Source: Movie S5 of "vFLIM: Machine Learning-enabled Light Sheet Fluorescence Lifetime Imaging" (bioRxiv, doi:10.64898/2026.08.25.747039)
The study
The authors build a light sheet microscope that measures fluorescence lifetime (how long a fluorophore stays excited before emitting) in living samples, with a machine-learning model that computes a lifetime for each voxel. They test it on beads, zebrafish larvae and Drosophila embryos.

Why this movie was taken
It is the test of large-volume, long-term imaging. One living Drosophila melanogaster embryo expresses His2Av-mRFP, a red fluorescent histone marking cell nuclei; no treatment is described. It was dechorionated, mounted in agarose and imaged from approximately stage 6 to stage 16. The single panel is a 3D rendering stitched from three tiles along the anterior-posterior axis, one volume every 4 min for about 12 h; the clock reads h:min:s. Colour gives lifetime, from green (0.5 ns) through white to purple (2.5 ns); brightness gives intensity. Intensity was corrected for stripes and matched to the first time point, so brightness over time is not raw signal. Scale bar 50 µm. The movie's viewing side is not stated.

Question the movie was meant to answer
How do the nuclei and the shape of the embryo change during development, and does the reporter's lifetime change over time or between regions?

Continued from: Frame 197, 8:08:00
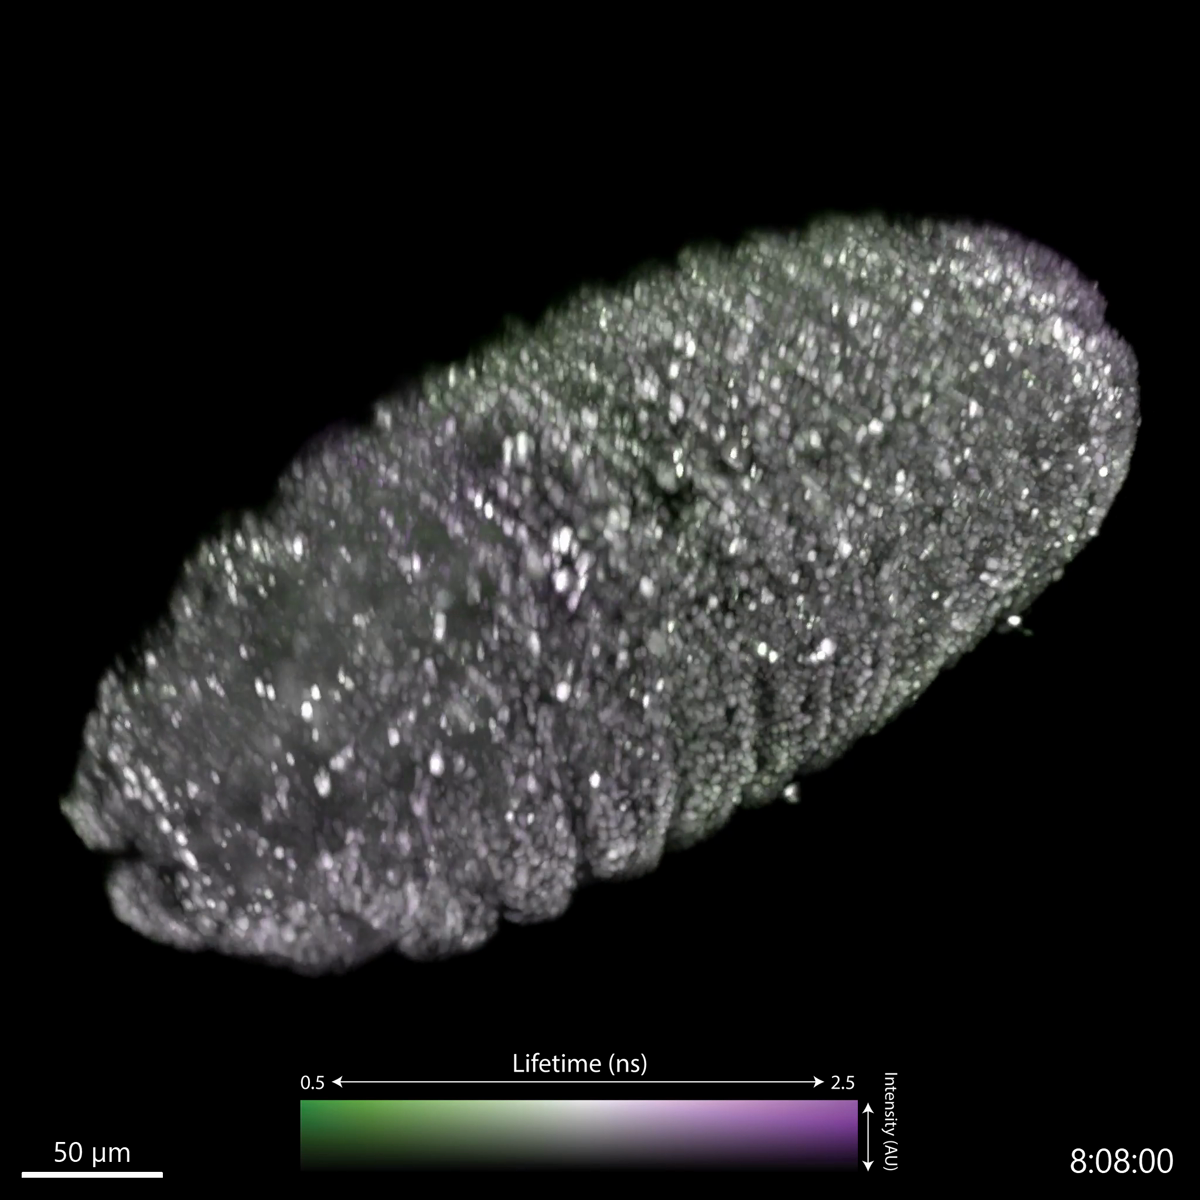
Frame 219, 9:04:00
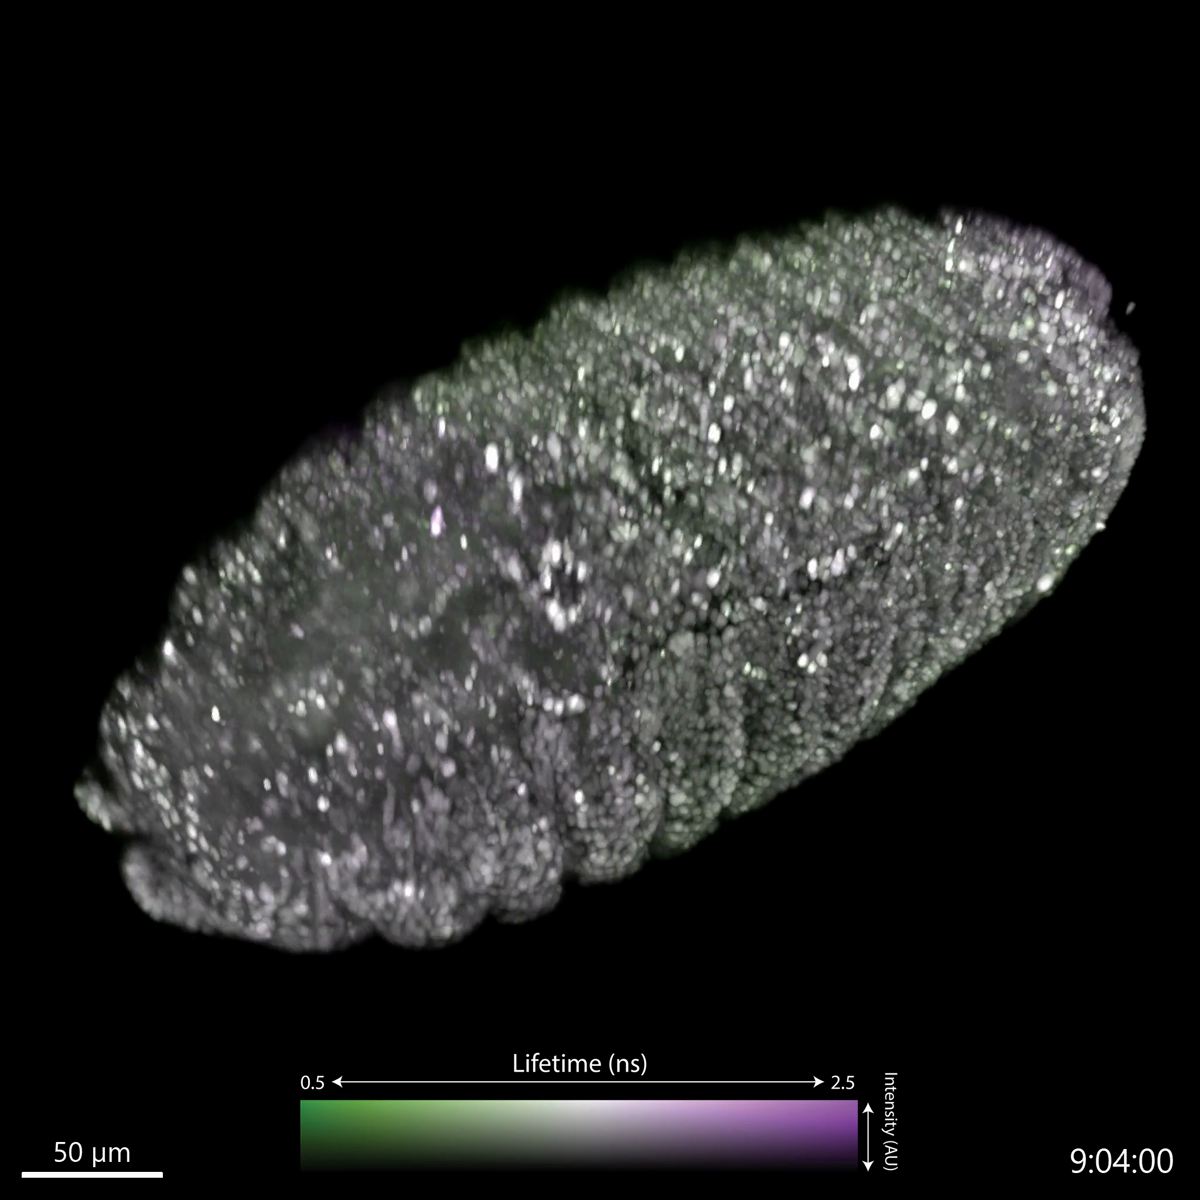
The lateral epidermis is separating more clearly from the tissue above it, which probably places the embryo at stage 13, as dorsal closure begins. Along the lower flank, each segmental lobe now ends at a distinct upper margin, where small, even nuclei meet a dark border and larger, bright, scattered nuclei. The margin emerges gradually and is sharpest by 9:04. In other embryos, this leading edge builds an actomyosin cable while amnioserosa contraction draws the flanks together. I see no clear upward advance yet, and nuclei cannot show the cable; a deep fold is an alternative.

Toward the thin domain, some flank nuclei elongate across the body axis after about 8:36, fitting epidermal stretching toward the dorsal side. A nucleus-poor arc opens late at mid-trunk, and the nearby bright cluster loosens into a ring around a gap, perhaps as underlying tissue is reshaped.

The detached bodies disappear, so their fate is unclear. Longer lifetimes beside the thin domain fade further; no global shift appears.

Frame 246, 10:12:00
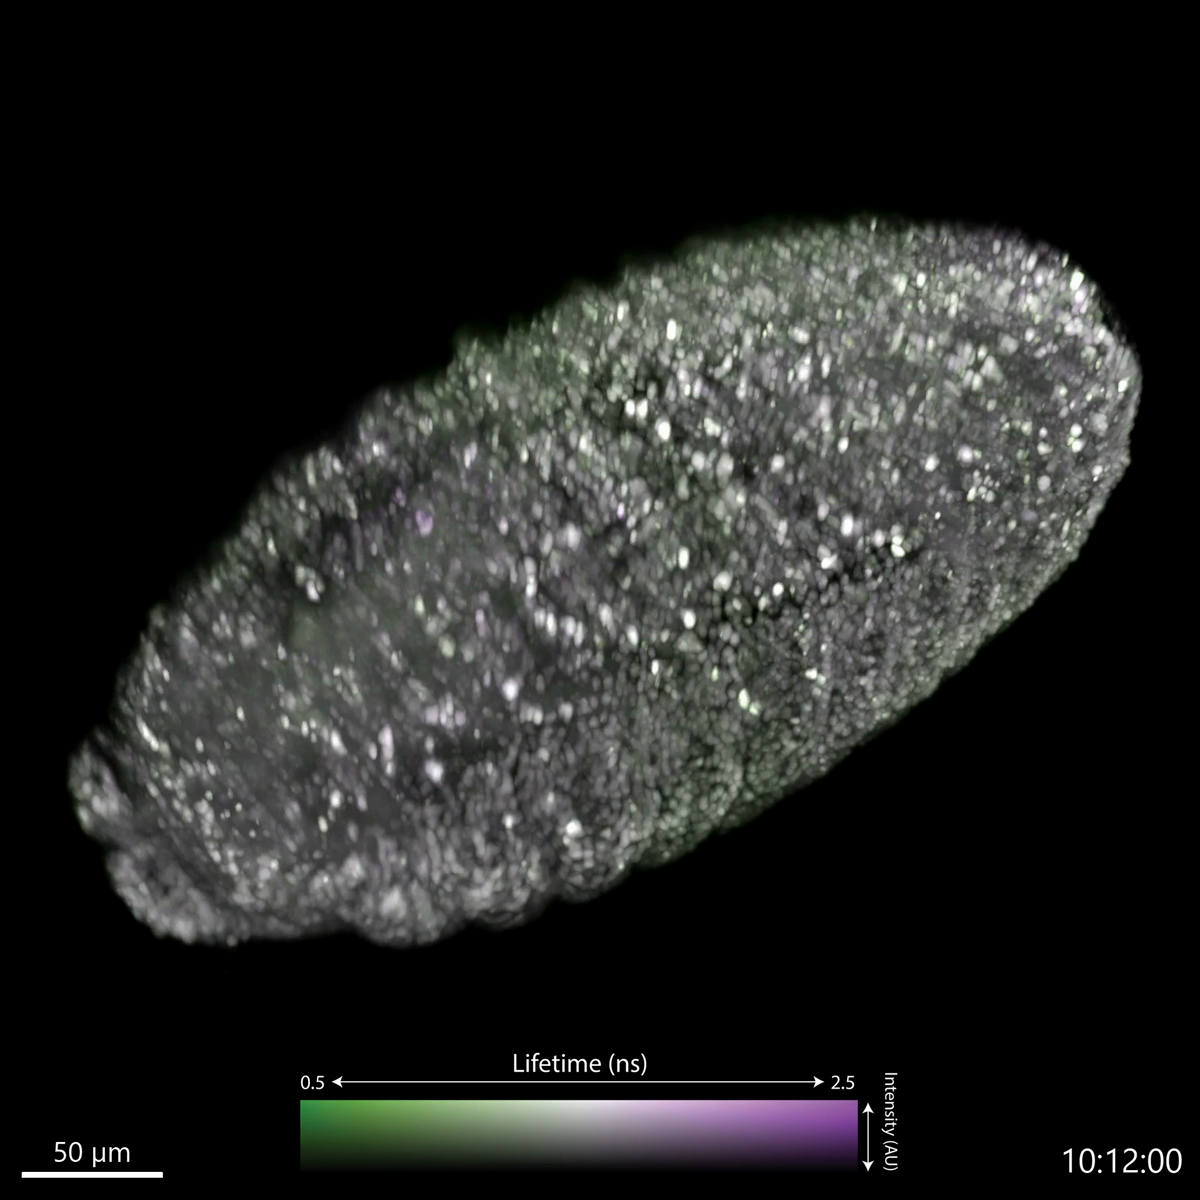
The lateral epidermis is probably stretching and flattening as the embryo moves through stage 13, but closure is still not demonstrated. Its creases and clefts become shallower, especially after about 9:48, and nuclei nearer the notched pole stay elongated across the body axis. In other embryos, flank cells lengthen dorsally while amnioserosa contracts; a slight roll could also soften the clefts. The upper margin stays recognisable and a dark border extends it toward the notched pole by 10:00 to 10:12, yet it does not clearly climb.

The nuclei ringing the mid-trunk gap disperse into a looser line by about 9:40. A dark recess opens in the upper flank beside the thin domain from about 9:48, perhaps a fold or reshaping internal tissue. The lobes at the notched pole broaden, so morphogenesis continues there whichever end it is.

At the opposite pole, the notch smooths by about 9:40 and its long-lifetime cap fades toward mid-scale. The cap is not alone: lifetimes slip slightly shorter along the whole embryo, by about 0.01 to 0.03 ns in nuclei and more in the haze between them. A growing share of short-lifetime background or changing depth could explain this without altered chromatin.

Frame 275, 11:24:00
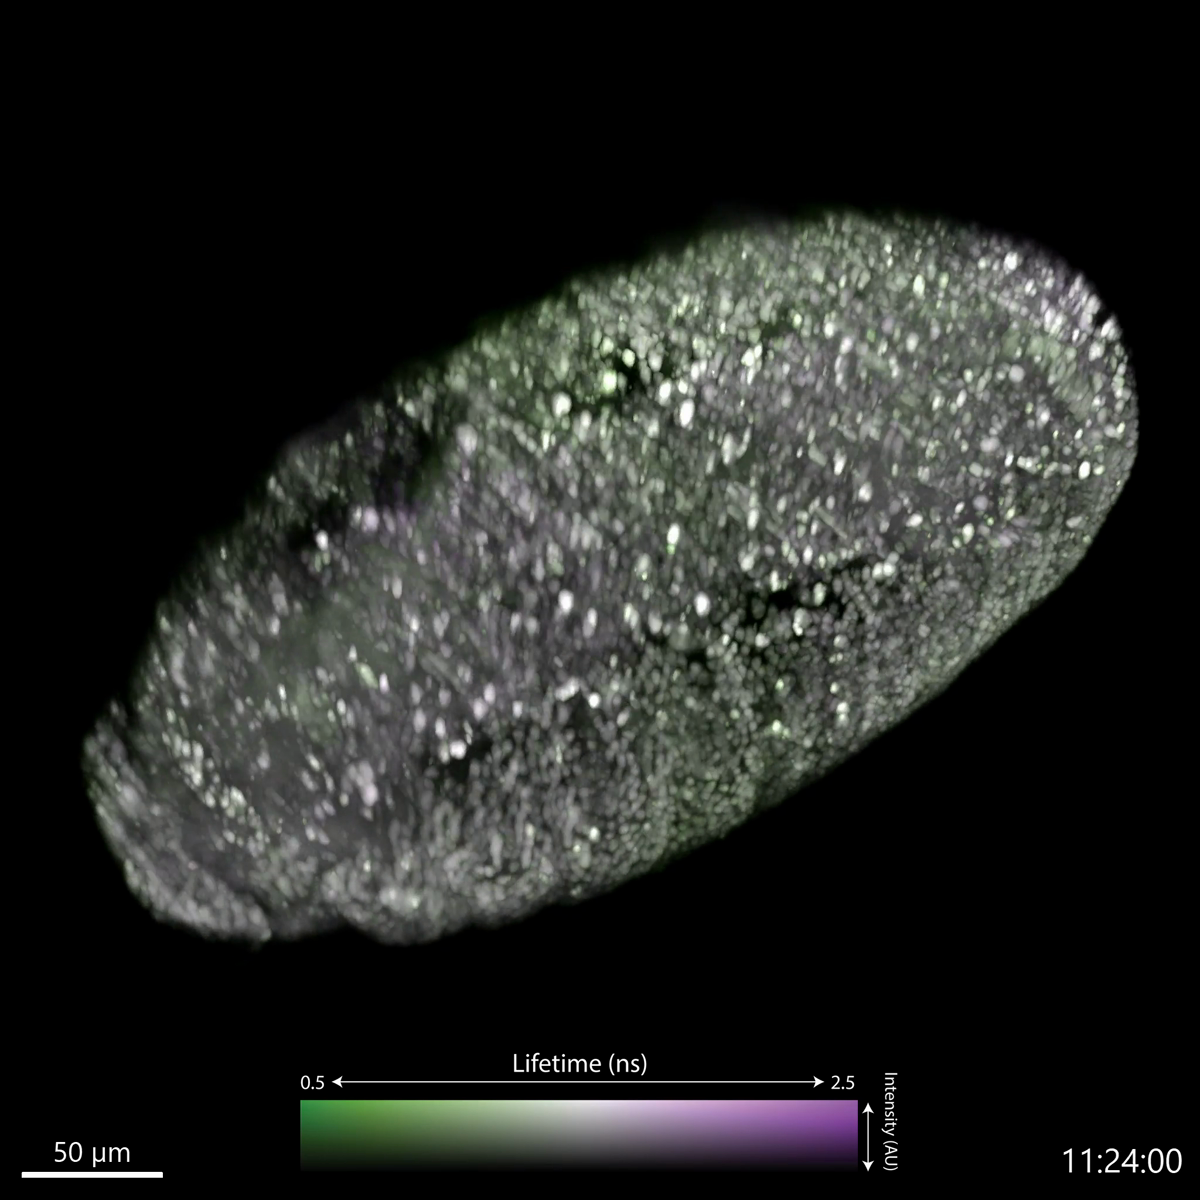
The body wall is smoothing out, but dorsal closure still isn't visible. The scalloped lower flank flattens, mostly between about 10:36 and 11:00, until only a cleft near the notched pole remains, while nuclei on that side stay elongated across the body axis. Flank cells are probably stretching and levelling their furrows, as in other embryos at stages 13 to 14. The lobes at the notched pole flatten into one plate without the end of the embryo drawing back measurably, so head involution, if this is the head, is not shown.

The dark border above the lower epidermis widens into a nucleus-poor strip with large, bright nuclei, and a similar gap opens in the upper flank from about 10:24. These could be opposite epidermal margins seen from the dorsal side. Yet in 140 minutes since 9:04 the lower margin hasn't clearly climbed, so the leading-edge reading is weaker; separating deep tissues are an alternative.

Lifetimes now shorten along the whole embryo, by roughly 0.03 to 0.05 ns, most strongly around the upper gap and in the haze, and stay relatively longest beside the thin domain. The haze changes most, so rising background may drive the shift more than chromatin does.

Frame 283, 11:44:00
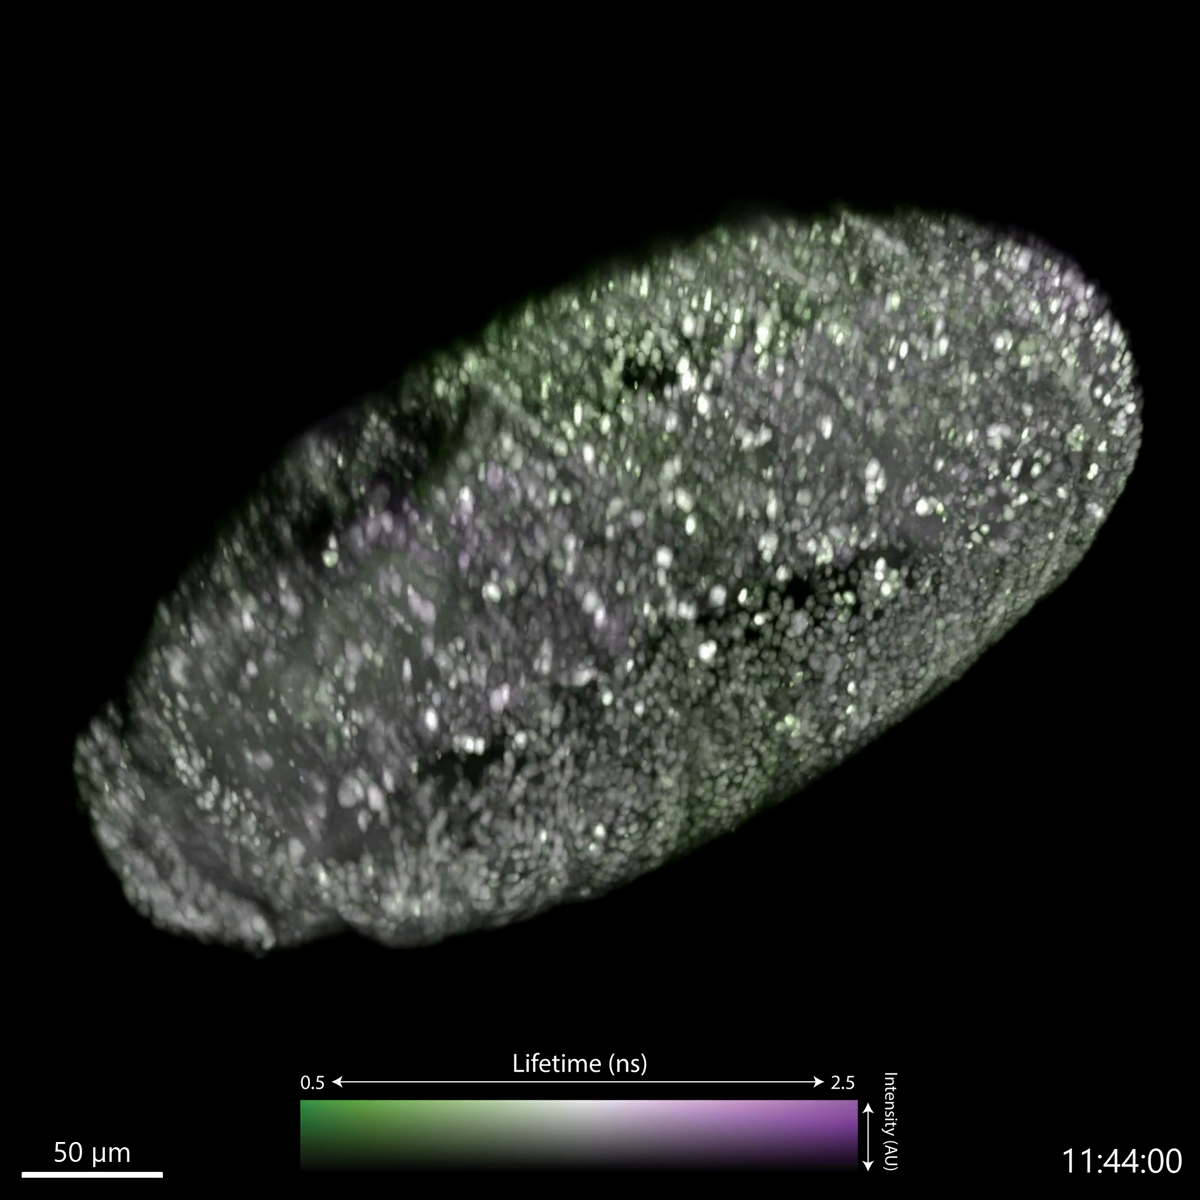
The embryo keeps its overall body plan over these 20 minutes, with only slow changes in the flank. The lower epidermis smooths a little further, and its nuclei nearest the notched pole look rounder and less drawn out across the body axis. Its cells may be relaxing or settling into a packed sheet. The trunk surface creeps only about 5 µm away from the notched pole, which could be drift. The dark strip above the lower epidermis and the upper gap both persist without converging, so closure still isn't shown. The authors place the end near stage 16, when closure is normally complete, so these strips may be separating internal tissues instead of epidermal edges, or this embryo may be slower than its clock suggests.

Large, bright nuclei along the strip change arrangement between volumes, which could reflect wandering hemocytes, but individuals can't be followed. The plate at the notched pole shows no lasting advance or withdrawal.

Short lifetimes strengthen around the upper gap, where they end at a straight line across the body that is probably a tile junction. A slighter shortening runs through the rest of the embryo, again strongest in the haze, which points to background rather than one cell type.

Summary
The embryo builds its body by folding, dividing and sliding one cell sheet around yolk inside a fixed envelope; His2Av-mRFP shows this through the nuclei. In the first 45 minutes nuclei stream toward the pole that becomes notched, at up to 3 µm/min, while the flanks converge and the opposite pole stays still: rapid germband extension. Packing then tightens, by about a third in the lower trunk by 3:48, which fits patterned divisions, though none was followed cell by cell. A flank row of openings, possibly tracheal pits, appears around 3:30 and later becomes indistinct. From about 5:00 the trunk flows back the other way, reaching nearly 4 µm/min at 6:00 to 6:36 and stopping by 7:00, which is germband retraction; a nucleus-poor domain opens behind it. The notched pole then pushes out by about 25 µm and splits into lobes. Segmental lobes are prominent at 9:04 and mostly flattened by 11:00. At 11:44 nucleus-poor strips still separate the lower flank from tissue above. Dorsal closure, expected by stage 16, was not seen. The poles remain unassigned: early flow suggests the notched one is posterior, but the lobes and the exposed thin domain suggest anterior.

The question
The movie answers this partly. Shape and nuclear packing clearly change: compare 0:00 with 3:48 for denser nuclei, 6:12 for the thin domain, 9:04 for segmental lobes and 11:44 for the smoothed flank. Read from the colour scale, nuclear lifetime also changes across the embryo, from about 1.59 to 1.52 ns in the first two hours, nearly steady until about 8:30, then down to about 1.44 ns at 11:44. Regions differ as well: the notched half lengthens during retraction and then returns, and the upper mid-trunk is shortest at the end. The haze between nuclei falls even further late, to about 1.3 ns, so background, bleaching under matched brightness, depth and tile boundaries could all contribute. These rendered values cannot be assigned to chromatin or cell type.

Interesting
1. Lifetime shortens along the whole embryo after about 8:30, in haze more than in nuclei. Growing autofluorescence relative to a fading reporter is the likeliest cause, but a real change in the reporter's surroundings is possible. Confidence in the trend is good, in its cause low. An unlabelled embryo imaged the same way and raw photon counts would separate these.

2. Germband retraction starts slowly, accelerates within about an hour, and stops within about 15 minutes, just as the notched pole bulges out. Tissue swinging into that end may both fill the pole and halt the movement. The timing is measured, the link a guess. Membrane and myosin markers, with laser cuts, would test for tension, and a head or tail marker would settle the poles.

3. Large, bright nuclei scatter along the strips late (11:44), alongside small, compact spots, some with shorter lifetimes. They could be hemocytes, endocycling cells and dying-cell debris; confidence is low. A hemocyte reporter, DNA-content measurement and a caspase sensor, imaged faster than every 4 minutes, would identify them.

